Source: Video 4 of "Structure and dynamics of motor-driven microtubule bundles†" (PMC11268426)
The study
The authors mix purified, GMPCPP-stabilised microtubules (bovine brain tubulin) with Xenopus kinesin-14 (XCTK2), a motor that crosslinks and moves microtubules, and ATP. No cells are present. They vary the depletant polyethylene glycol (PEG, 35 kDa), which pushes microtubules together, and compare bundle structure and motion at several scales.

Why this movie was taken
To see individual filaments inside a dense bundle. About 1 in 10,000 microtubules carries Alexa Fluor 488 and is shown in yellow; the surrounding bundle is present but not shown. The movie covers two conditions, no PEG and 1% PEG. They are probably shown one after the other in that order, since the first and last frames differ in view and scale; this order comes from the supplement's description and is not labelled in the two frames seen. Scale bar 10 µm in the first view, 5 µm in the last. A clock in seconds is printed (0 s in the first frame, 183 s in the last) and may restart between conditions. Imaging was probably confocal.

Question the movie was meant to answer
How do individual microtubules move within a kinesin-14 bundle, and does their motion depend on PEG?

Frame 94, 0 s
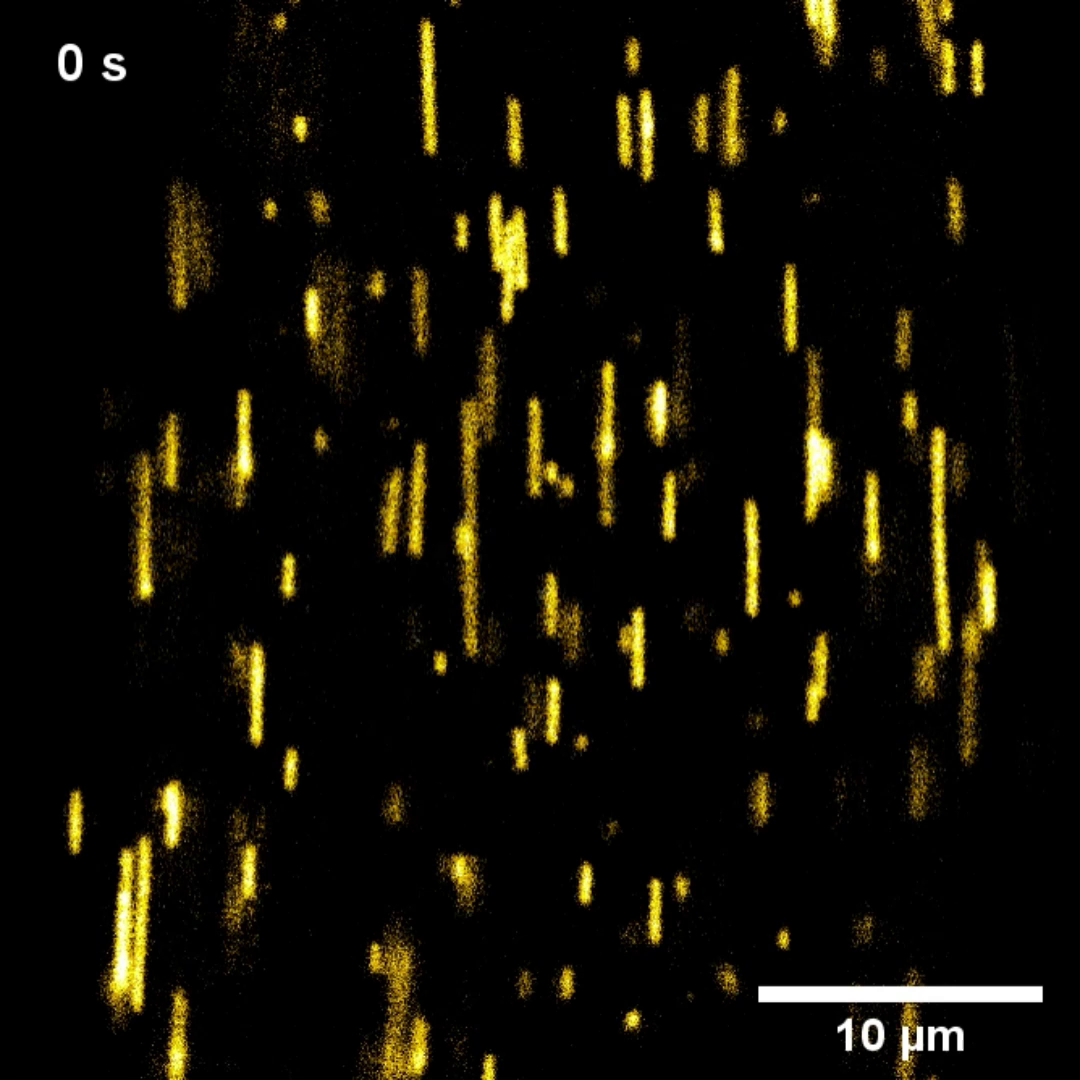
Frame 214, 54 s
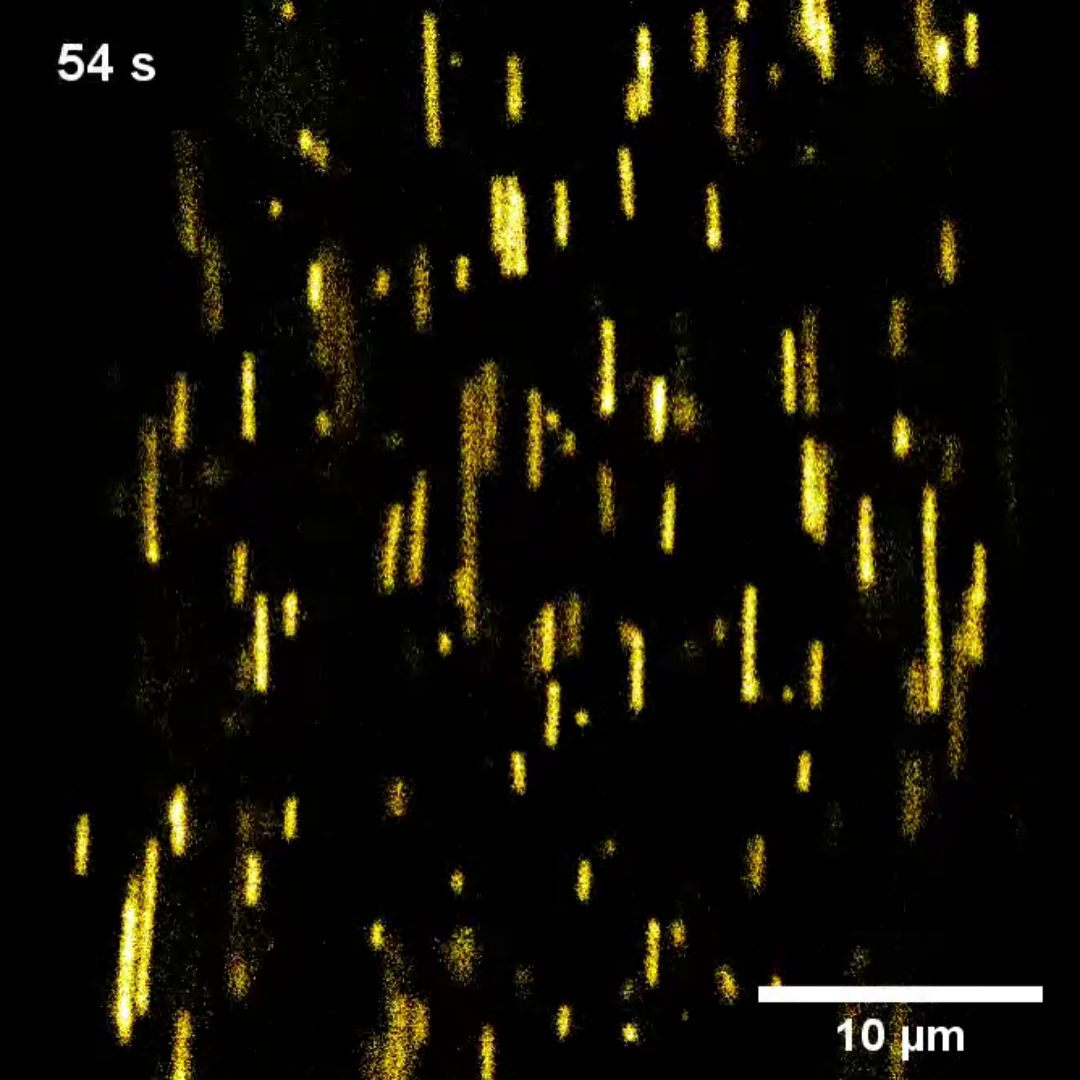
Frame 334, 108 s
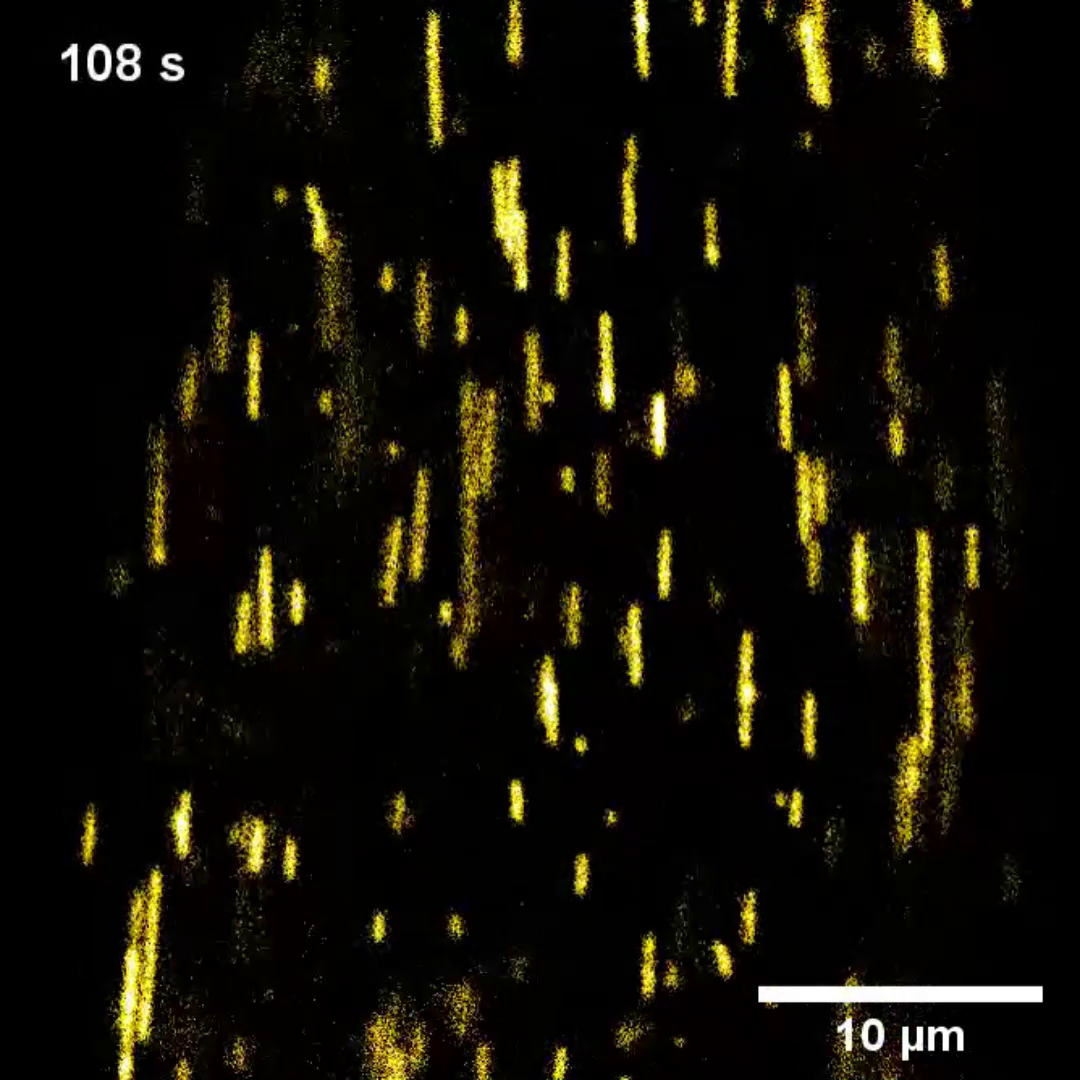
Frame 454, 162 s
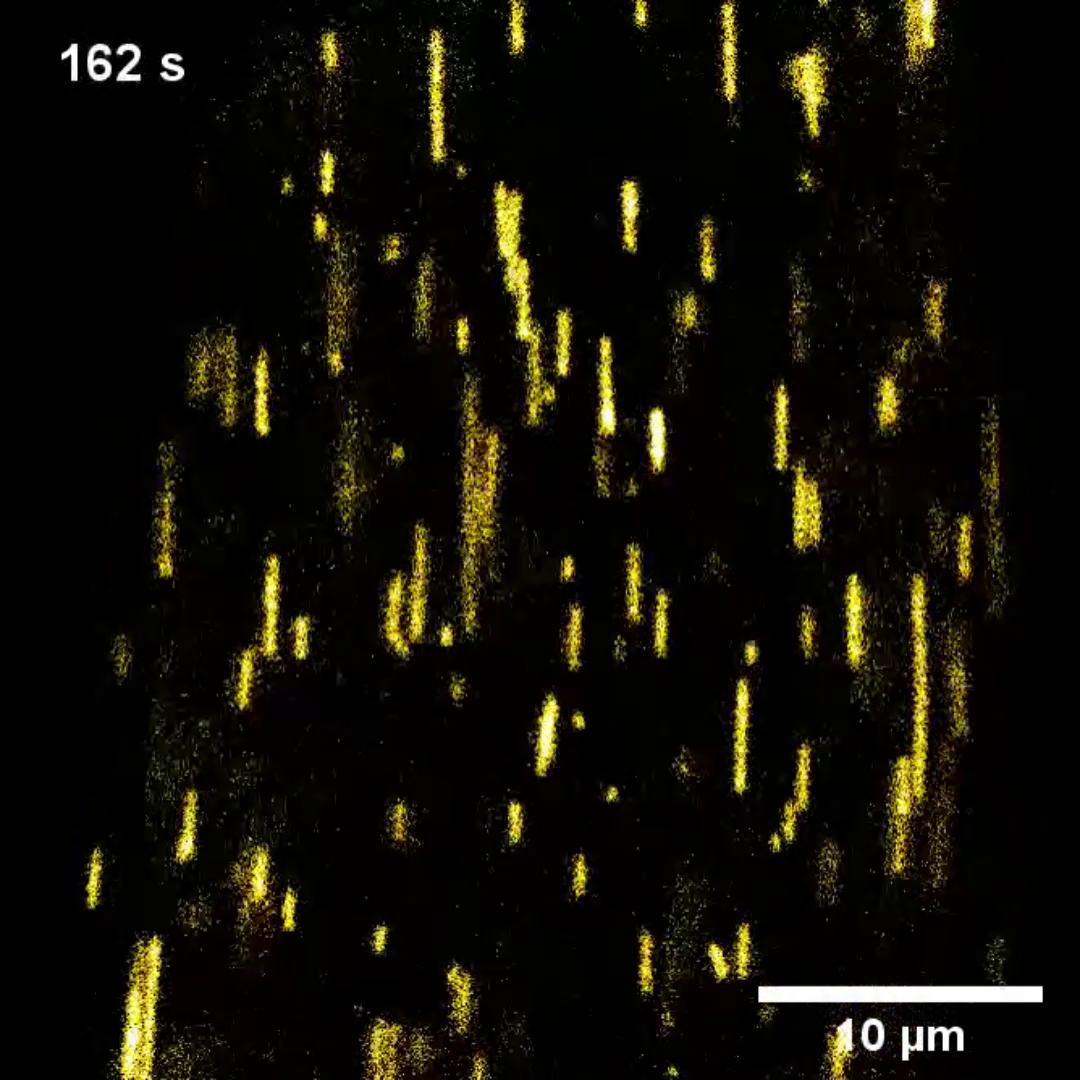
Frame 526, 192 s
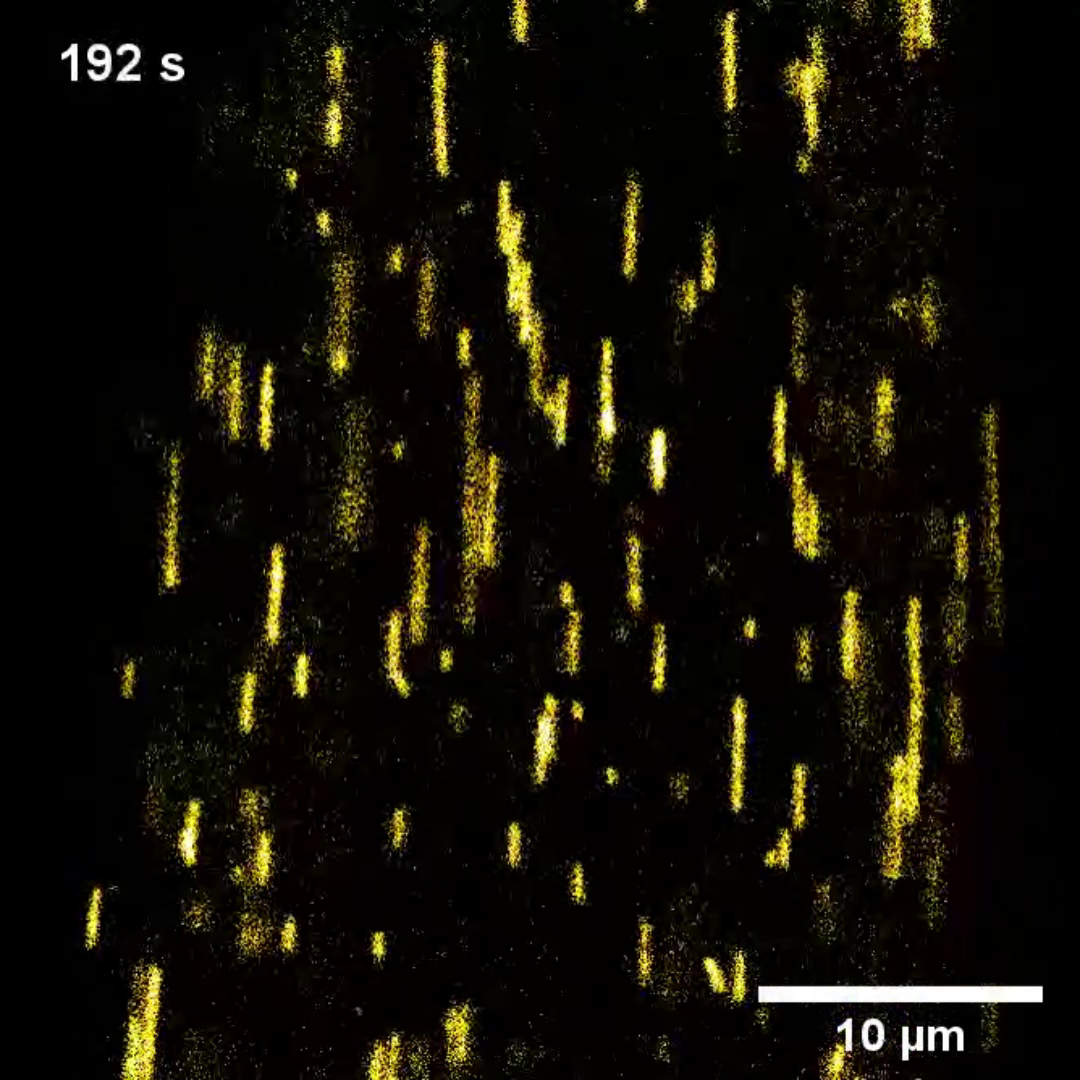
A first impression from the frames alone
A short fragment traverses a long microtubule from tip to tail, with a stall on contact and a spell of being carried. Seen: a faint fragment lies just ahead of the advancing long filament. They meet at about 48 s, and the long filament, which had been advancing at roughly 60-70 nm/s, almost stalls until about 72 s, although another fragment nearby keeps moving. The fragment then appears as a bright bump part-way along the filament, travels with it for about 0.8 µm (about 84-120 s), then slides back along it at roughly 70 nm/s, appears as a hook on the trailing end near 144-156 s and separates by 162 s. The notes missed this transit. Inference: the pair may switch between locked and counter-sliding states, and the meeting may have braked the long filament. This would qualify the earlier inference that no single pairing sets a filament's speed. A chance overlap at another depth is possible, and a second fragment makes a similar excursion in the carried interval, so local flow may explain the carrying.

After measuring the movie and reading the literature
Fragment passes a filament beside it, probably unlinked
In one encounter in a motor-driven bundle, a short labelled microtubule passes a long one that pauses just after they meet, but the two lie a few filament spacings apart and other filaments pause about as often with no labelled partner ahead, so this single event does not show that the meeting caused the pause.

Kinesin-14 bundles without PEG contain two interpenetrating populations of microtubules sliding in opposite directions. The question was whether one labelled encounter shows two filaments braking, locking and releasing each other. Two tests that would decide it, depth of the pair and motion of their unlabelled neighbours, cannot be run on this movie.

The sequence is real, in one event. The long filament moves down at 52-69 nm/s, meets a faint half-micrometre fragment end-on in projection at about 46-48 s, and from 50-53 s to 68.5 s hardly moves. The fragment runs along its flank, keeps station at 90-120 s (relative speed 7 nm/s), reverses at 124.5 s and leaves past the trailing end at about 153-159 s. Drift does not explain it: median tracer velocity stays near zero. The movie does shift against its flipped twin in Video 3, so relative velocities are the safest numbers.

The proposed mechanism is not supported. First, the two are probably not neighbours. The fragment lies about 270 nm off the filament's axis just before contact and after separation; overlap estimates range from 110 to 320 nm. Lattice spacing is 45.8 nm and the motor about 25 nm long, so one motor is unlikely to link them. Second, stalls are ordinary: 16 of 42 fast tracks stall, and a labelled tracer lay ahead in 6 of 26 stalls against 14 of 68 fast windows without one. Third, velocities of the pair correlate no better during overlap (0.30) than before contact (0.67).

Several measurements go the other way. The stall follows contact within one or two frames. The slowdown is beyond the 5th percentile of 56 paired tracks. Relative sliding fell from 76 to about 17-24 nm/s late in the stall, so the pair nearly stopped relative to each other. Offsets are smallest (149-165 nm) in the co-moving spell, and a stricter threshold gives 6 of 26 against 10 of 68. Some nearby down-movers also slowed at 51-72 s, which suits shared local motion.

The best account, inferred, is a chance side-by-side passage, each filament coupled to its own changing set of unlabelled partners. The paper shows the same field in Fig. 3A, a similar passage in Fig. 3B and velocity decorrelation over tens of seconds in Fig. 3E; it mentions end collisions only as a possible contributor. Stalling at end encounters is known for PRC1-Kif4A pairs. What remains new is a description of one passage. A decisive test needs denser two-colour labels, depth resolution and many encounters sorted by measured separation.

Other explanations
Shared motion of a local sub-bundle (about 22%). FOR: nearby down-movers also slow at 51-72 s (49 to 21, 49 to 24, 46 to 18 nm/s); a filament 2.2 µm away correlates with the fragment at r = 0.91, picked from 11. AGAINST: the other 10 range from -0.66 to 0.46, leaving out the filament itself; pair correlations within 2 µm are -0.18 to 0.20; a nearby dot speeds up from 57 to 67 nm/s.
Encounter braking, or locked/sliding switching, direct or through neighbours (about 10%). FOR: timing; drop in relative speed; steady spacing at 90-120 s. AGAINST: lateral offset; no clear enrichment of tracers ahead of stalls; some slowing (69 to 52 nm/s) before contact; coupling not stronger during overlap.
Drift or stabilisation artefact (about 3%). FOR: Video 4 shifts along the axis against Video 3 by 0-63 nm/s, coarsely estimated. AGAINST: median tracer velocity is 8 nm/s at 36-48 s and 1 nm/s at 51-72 s; relative velocities are unaffected.

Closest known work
PMC11268426 (source, opened) is nearest: same field, side-by-side passing (Fig. 3B), velocity decorrelation (Fig. 3E). Left as new: a description of one stall and one co-moving spell during one passage, with no mechanism.
PMC6200392 (passages opened): PRC1-Kif4A pairs stall when plus-end tags collide; 5% stall before. Same: stall on end encounter. Differs: directly crosslinked pairs, stable end tags, lasting stall.
PMC5992172 (passages opened): full-length Ncd slides antiparallel pairs while parallel pairs are static. Same motor family. Differs: isolated pairs; no switching in the passages read.
PMC4639704 (passages opened): simulated growing bundles in which most filaments move together. Differs: a model, no single encounter.
PMC7244531 (abstract only): Ncd-driven microtubules move helically around each other; a possible cause of depth change, untested here.

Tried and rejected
Tests that could not be run: depth of the two filaments (single optical plane), the motion of unlabelled neighbours, and contact at higher label density.
Common-mode drift as cause: median tracer velocity near zero. Video 3 as a repeat: same acquisition. Bundle channel: darkest row of the down-moving bleached stripe at 661, 682, 691, 714, 731, 750, 761, 776 px from 3 to 87 s; no visible stop at 51-66 s, but 9-15 s sampling and fading make this weak. Other crossings: a bright spot runs along a defocused filament and off its end, and two bright filaments come to overlap; not measured frame by frame.
Limits of the stall test: merged objects break tracks, windows from one track are not independent, the studied event is itself among the stalls, and result varies with threshold (7/26 vs 19/68, 6/26 vs 14/68, 6/26 vs 10/68). Fragment brightness rose from 9-18 to 35-41 thousand; this fits a depth change but was not calibrated, and part of the rise precedes contact. My first draft said the fragment slid at 41 nm/s throughout the stall; the positions show it slowing to 17-24 nm/s, so that was narrowed.

